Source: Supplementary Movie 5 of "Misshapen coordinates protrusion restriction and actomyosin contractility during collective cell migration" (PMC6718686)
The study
Border cells are somatic cells of the egg chamber that form a small cluster of 6–10 cells and migrate together between the giant nurse cells towards the oocyte. The authors ask what the Ste20-like kinase Misshapen (Msn), already known to be involved in this migration, does in these cells. They also study Moesin, a protein that links actin to the plasma membrane.

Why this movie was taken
It tests a combined condition. Border cells express RNAi against msn (partial depletion, flies kept at 25 °C) together with MoeT556D, a constitutively active form of Moesin (label "msn RNAi + MoeTD"), and the actin probe LifeAct::GFP. The driver is c306-Gal4. A living, dissected egg chamber was filmed on a spinning-disk confocal, one image every 3 min. There is a single panel in inverted greyscale, so stronger LifeAct::GFP signal is darker. The black and red arrows were added by the authors. No clock or scale bar is visible in the frames supplied.

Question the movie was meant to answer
How do the shape and position of the border cell cluster change over time when msn RNAi and active Moesin are combined?

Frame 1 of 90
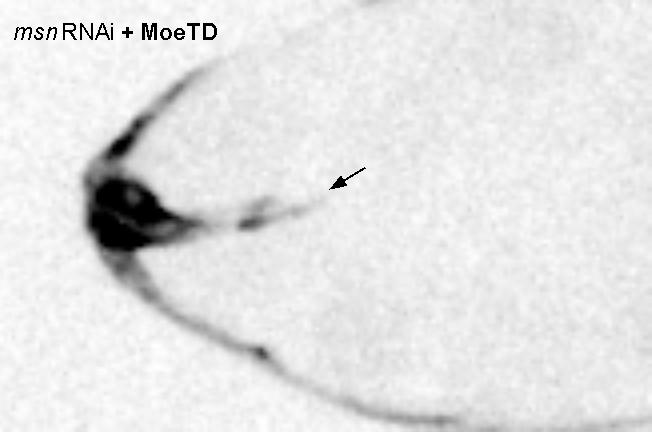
The border cell cluster is still at the anterior tip of the egg chamber, but it has already sent a long protrusion between the nurse cells toward the oocyte. Dense LifeAct::GFP marks F-actin in the rounded cell bodies, which remain against the anterior epithelium. From their tapered front a thin process runs posteriorly, swells and seems to fork, then fades near the black arrow. The cluster is therefore polarised but not detached, and one frame cannot show whether it is stuck or about to leave.

Thin follicle cells along the egg chamber's edge also carry the probe, as expected if c306-Gal4 is active in anterior follicle cells. The germline nurse cells are unlabelled, so they appear as the pale space being invaded.

In normal clusters, guidance receptors promote Rac-driven actin protrusion at the front, E-cadherin grips the nurse cells, and actomyosin contraction helps retract protrusions and free the rear. Active Moesin ties actin to the membrane and can stiffen the cortex. The movie, about 4.5 hours at 3 min per frame, asks whether msn-depleted cells with constitutively active Moesin can control protrusions, stay compact, detach and advance. The long process may reflect weak retraction, but wild-type clusters also extend long leading protrusions before detaching.

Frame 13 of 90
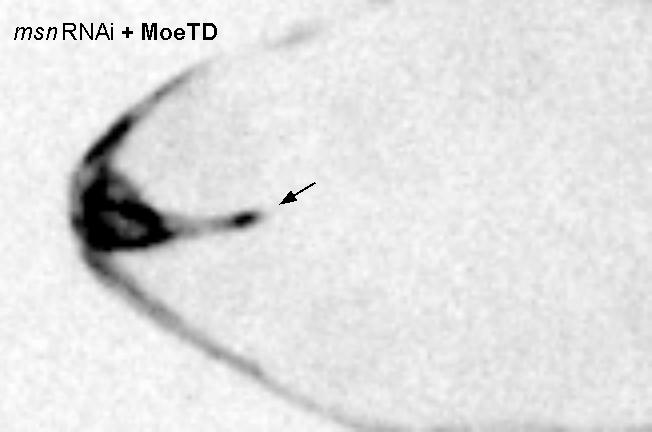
Over about 36 minutes the border cells take back the far end of their leading protrusion but do not leave the anterior epithelium. The faint distal process and its fork disappear mostly in the first 20 minutes or so, while the F-actin-rich swelling draws back toward the cell bodies. The protrusion then lengthens again modestly, carrying dense LifeAct::GFP near its tip, so it ends shorter and unbranched.

These cells can therefore both retract and rebuild a protrusion, which weakens my earlier suggestion of weak retraction. Local actomyosin contraction or actin disassembly could shorten it, with new polymerisation driving the regrowth; LifeAct alone cannot separate these. A thin end slipping out of focus could exaggerate the loss.

The cell bodies stay grouped, and their tapered front sharpens, blunts and sharpens again without net advance. Protrusive activity is not yet being converted into cluster movement, perhaps because rear adhesion still holds, although normal clusters also pause before detaching.

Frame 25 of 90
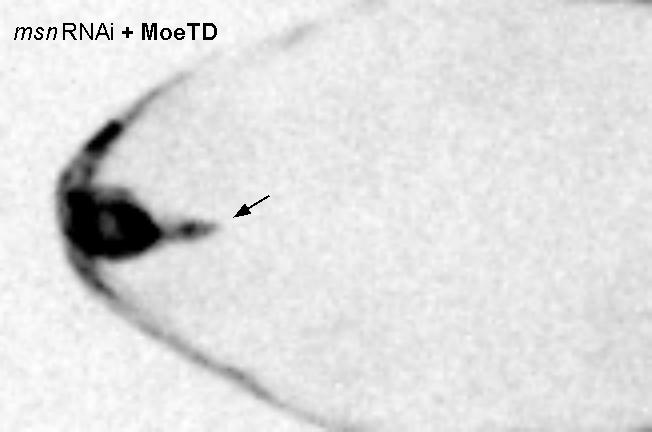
The border cells go through another cycle of extension and collapse while the cluster stays anchored to the anterior epithelium. For about the first 18 minutes the leading process reaches further between the nurse cells, becoming thin and bent as the cluster front tapers behind it. Over the next 12 minutes or so the middle is lost from view, leaving a pale distal remnant apart from a short stub. The remnant then disappears, and the stub grows modestly with an F-actin-rich swelling as the cell bodies round up.

Rapid shortening followed by renewed growth near the base fits local contraction or actin disassembly, then new polymerisation. The distal piece could be a severed fragment, but a neck too thin or out of focus is equally plausible, so apparent length is an imperfect measure of retraction.

The cluster front gains no ground relative to the anterior tip. A second unproductive cycle makes poor traction or failed rear release more likely, though a long pre-detachment pause remains possible.

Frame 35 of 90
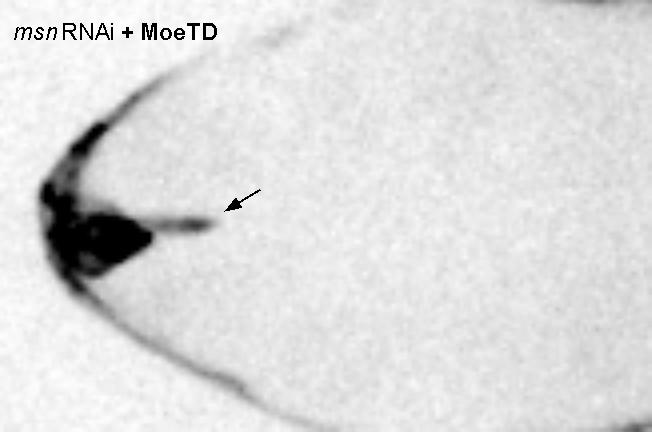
The border cells go through a third extension and collapse, this time with a much bulkier front, yet still fail to leave the anterior epithelium. In about 9 minutes the leading process stretches into a long, thin thread. Within another 6 minutes it fades to a pale distal trace, which is almost gone by 15 minutes after its peak.

As the thread disappears, a thick, F-actin-dense knob pushes out from the tapered cluster front. Retracted cytoplasm and actin may be collecting there, or part of a cell body may be moving into the base of the process. The advance does not hold: over the last 6 minutes the cluster front draws back and broadens, leaving a slimmer process with dense LifeAct::GFP toward its tip.

That process now emerges beside the cluster's point rather than from it, so a different cell may be leading, or the cells may have shifted around the same leader. Forward force is clearly being produced, which makes anchorage at the rear or weak front traction the likelier limit, though neither is measured here.

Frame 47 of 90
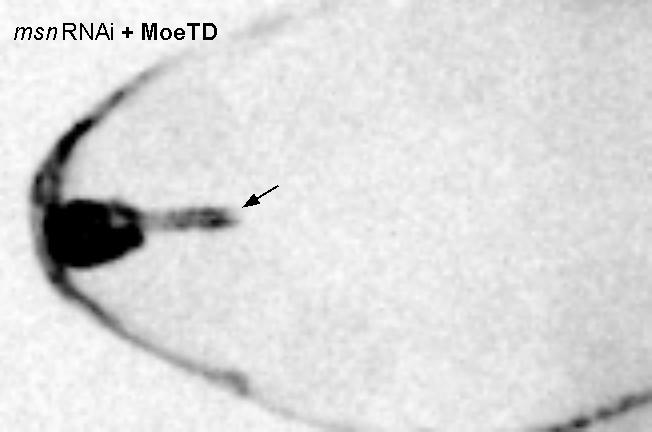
The border cells now hold a single protrusion instead of losing it, but the cluster remains anchored at the anterior epithelium. Over the first 12 minutes the process lengthens and LifeAct::GFP concentrates at its tip. It then shortens modestly, keeping a dense end on a thin, pale neck, and regrows over the last 12 minutes or so.

The dense tip persists almost throughout; only in the last 3 minutes does it break into mottled, partly paired streaks along a thicker process. Actin may be shifting along the cortex as the process widens, though two overlapping processes would look similar, and a single image cannot show whether the change will last.

Midway, the process can be traced back along the cluster's flank, which favours a leader whose body sits beside the point of the cluster. The cell bodies sharpen, broaden and finally round up compactly, with no net gain in ground. A longer-lived protrusion is therefore still not enough to move the cluster, consistent with poor rear release or weak traction, which these frames cannot separate.

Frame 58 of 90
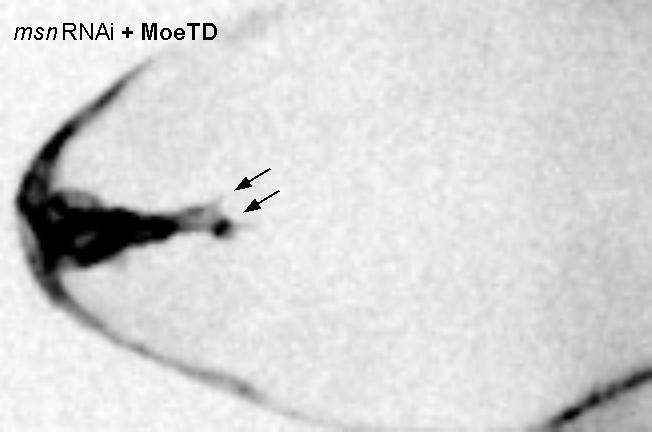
The border cells now move cell mass into the base of their protrusion, stretching the cluster toward the oocyte while its rear stays attached to the anterior epithelium. Over about 33 minutes the rounded cluster becomes a long wedge, its F-actin-dense front gaining roughly 40% in reach from the anterior tip. Most of this comes in the first 20 minutes or so, while the protrusion's end extends little, so the cells are filling the process rather than lengthening it.

LifeAct::GFP first gathers at the tip, then divides into two streaks and fades, leaving a fork with one faint arm and one actin-rich knob, marked by a second arrow. That strengthens the earlier possibility of two processes, though one splitting tip fits too.

A pale lobe emerges beside the rear, probably a weakly labelled cell exposed as its neighbours shift. The front has apparently found enough traction to pull cells forward, so rear release now looks the likelier limit.

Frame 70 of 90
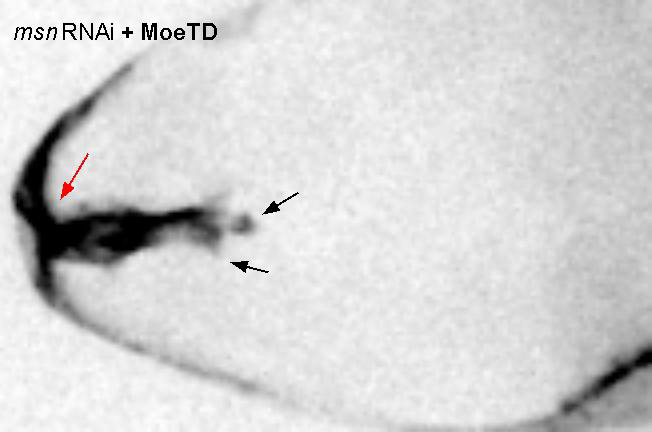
The border cells keep shifting forward, and their rear begins to narrow where it joins the anterior epithelium, though the attachment is still broad. Over about 36 minutes the wedge becomes a more even column, and its mass moves roughly 15% further from the anterior tip while the rear contact thins by about a fifth. The pale lobe beside the rear slides forward and flattens into the flank, thinning the attachment on that side, where the authors' red arrow marks the detachment defect in the last few minutes. This may be the start of release or only the stretching of a junction that will hold. In the study's movie of msn RNAi alone the rear also draws out thin without letting go, so thinning by itself does not show release.

At the front, F-actin-dense material fills the former neck within about 12 minutes, while the farthest reach gains only 5 to 10%. The fork persists, then rearranges in the final minutes: a small knob lies ahead, apparently separated, and a new blunt arm points to the other side. An out-of-focus neck could explain the isolated knob. The ends still all face forward and are few, whereas msn RNAi alone gives several protrusions spread around the cluster.

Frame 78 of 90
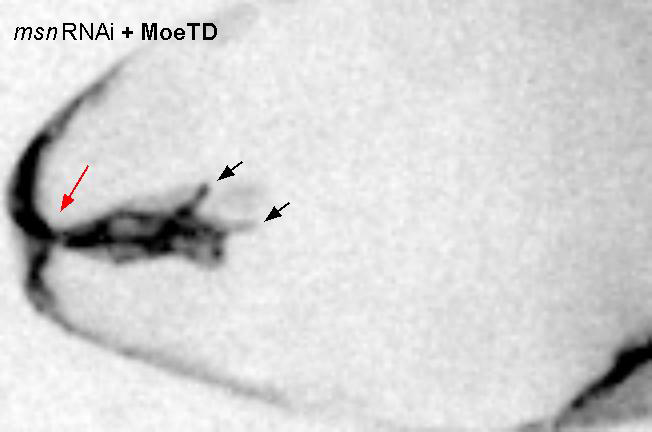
The border cells stretch their attachment to the anterior epithelium into a thin neck without breaking it. Over about 24 minutes the rear contact narrows to less than half its width, mostly after the first 9. At the end a slightly paler spot lies between the tapered rear and a small epithelial peak pointing toward it, beside the red arrow, but LifeAct::GFP still runs across at roughly two-thirds of the rear's level. The peak suggests that the junction is under tension as the cells pull forward. In the study's control movie a clear space opens behind the cluster within about half an hour; here the same region only thins.

The dense front gains little ground, so the change is mainly at the rear. The apparently isolated knob rejoins the front within minutes, favouring a hidden neck over a severed fragment. A pale arm off one flank comes and goes, an F-actin-dense spot near its base gives rise to a slender oblique spike, and a faint process points ahead. Protrusion is thus shared for now between a forward and a side site. LifeAct::GFP also resolves into cortical outlines around paler interiors as the cells fill the former neck, though active Moesin's contribution cannot be isolated here.

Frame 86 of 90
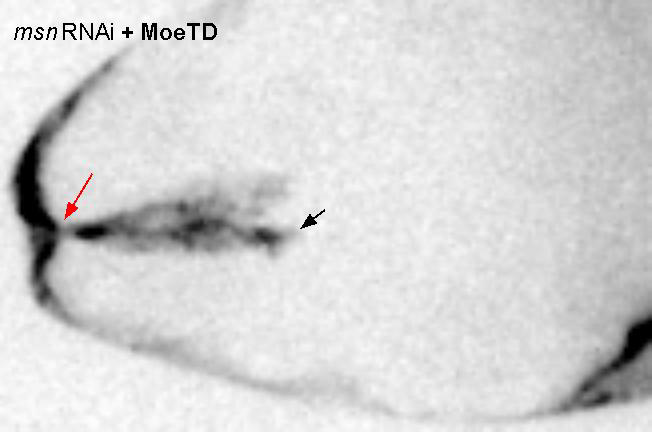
The border cells remain tethered to the anterior epithelium while one main protrusion takes the lead and pulls the cluster longer. The link at the rear thins and pales but stays continuous, with LifeAct::GFP still at nearly half the level of the F-actin-dense point behind which it runs. The rear barely moves while the leading tip gains about 15% in reach, so the cluster is stretching more than travelling as a compact group.

The oblique side spike collapses within about 9 minutes. As it goes, a new point forms at the front, gathers dense LifeAct::GFP at its tip and lengthens over the next 15 minutes, probably through local actin polymerisation with enough traction to hold. Losing the side spike in favour of one forward process means that these cells can still confine protrusion to the front, although a pale second arm becomes clearer alongside it late on.

Forward reach growing against a nearly fixed rear points to failed release, rather than failed protrusion, as the limit. The cluster's cortical outlines blur and fade while the neighbouring epithelium stays sharp, so the cluster is probably leaving focus, and actin loss cannot be inferred.

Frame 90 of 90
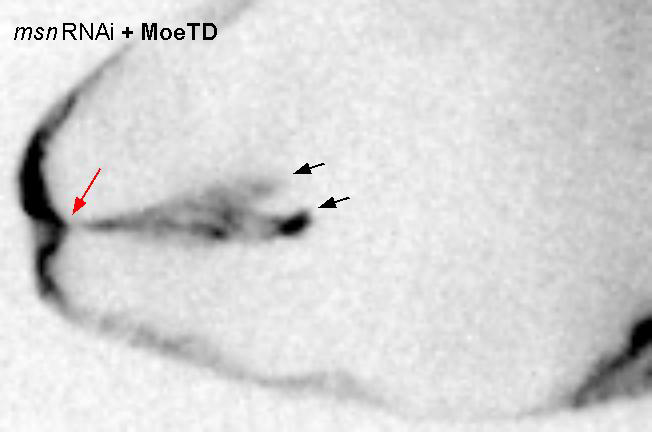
The border cells end the movie stretched rather than freed, with their front still pushing toward the oocyte and their rear drawn into a fine tail. Over the first 9 minutes the leading protrusion gains about another tenth in reach, and its irregular tip gathers into one dense LifeAct::GFP knob. It slips back slightly in the last 3 minutes. A pale second arm lies beside it, so protrusion is limited to two neighbouring forward sites, perhaps in different cells.

The rear's F-actin-dense spot thins and fades, and the pale stretch between it and the sharp epithelial peak lengthens. A faint strand still rises above background along it, and the peak and tail stay in line. Since the cluster also blurs while the epithelium stays sharp, a thin tether under tension that is partly leaving focus is likelier than a clean break.

After about 4.5 hours most of the cell mass has moved forward, but by stretching from a rear that lags. In the study's other movies a control cluster leaves the epithelium within about half an hour, and a cluster with msn RNAi alone also stays tethered by a drawn-out tail while protruding in many directions. Active Moesin therefore appears to help confine protrusion but not to restore release, in one egg chamber per condition.

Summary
Border cells must send an actin-rich protrusion between the nurse cells, grip them, and release their rear from the anterior epithelium. In other work, E-cadherin probably provides grip, and both loss and constant activation of myosin delay release and misplace protrusions (PMC8547955). Here LifeAct::GFP reports F-actin. From 0 to about 100 min, the cells stayed anchored at the anterior tip while protrusions extended and collapsed in three cycles; the third left a bulkier front that fell back. Until about 138 min one protrusion persisted, without advance. By 171 min the cells had filled its base, becoming a wedge, and its end had forked. From 171 to 207 min their mass shifted forward while the rear contact stayed broad; by 231 min it had thinned to less than half that width, still continuous. A side spike then collapsed and one forward process took over. At the end, about 267 min, an F-actin-dense knob led, a paler arm lay beside it, and a fine tail still pointed at the epithelium. Most cell mass moved forward, but by stretching, with the rear lagging.

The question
The cluster changes from a rounded group with a long process (frame 1), through repeated shortening and regrowth (frame 25), to a wedge with a forked front (frame 58), then an elongated body on a thinning rear (frame 78) and a drawn-out tail (frame 90). Its mass leaves the anterior tip after a delay of more than two hours, and its furthest reach ends about 30% beyond the first protrusion. Set beside the study's other movies, the two functions separate. A control cluster protrudes mostly from one site and is free within about half an hour. With msn RNAi alone, the authors mark up to six protrusions at once, usually three or more, and the cluster stays tethered for over five hours. Here they mark one protrusion in most frames and never more than two, yet the rear link persists. That fits the authors' description: active Moesin rescues protrusion restriction but not the detachment defect. With one egg chamber per condition the movies illustrate this rather than prove it, and late focus loss leaves the final state of the tether uncertain.

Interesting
First, the epithelium forms a sharp peak facing the tail (frames 78 and 90), suggesting that the junction is under tension. I am moderately confident, since tissue folding could look similar. Cutting the link with a laser and measuring recoil, with E-cadherin and membrane markers to reveal the tether, would test this.

Second, protrusion and detachment come apart. In the study's msn RNAi + RokCAT movie, where Rok, a kinase that activates myosin, is constitutively active, the cluster breaks free after about 1.5 hours, leaving a strand on the epithelium, while side protrusions remain: the reverse of this movie. Probably Moesin limits protrusion through the cortex while myosin contraction releases the rear. Imaging phospho-Moesin and myosin together in control and msn RNAi clusters would tell where each is lost.

Third, cell mass fills an existing process before the rear thins (frames 58 to 78), so front traction may draw the rear out but seems insufficient to break it. The order is clear, the causation a guess. A myosin reporter could show whether contraction is missing at the neck, and photo-inhibiting Rac at the front whether pulling thins it.

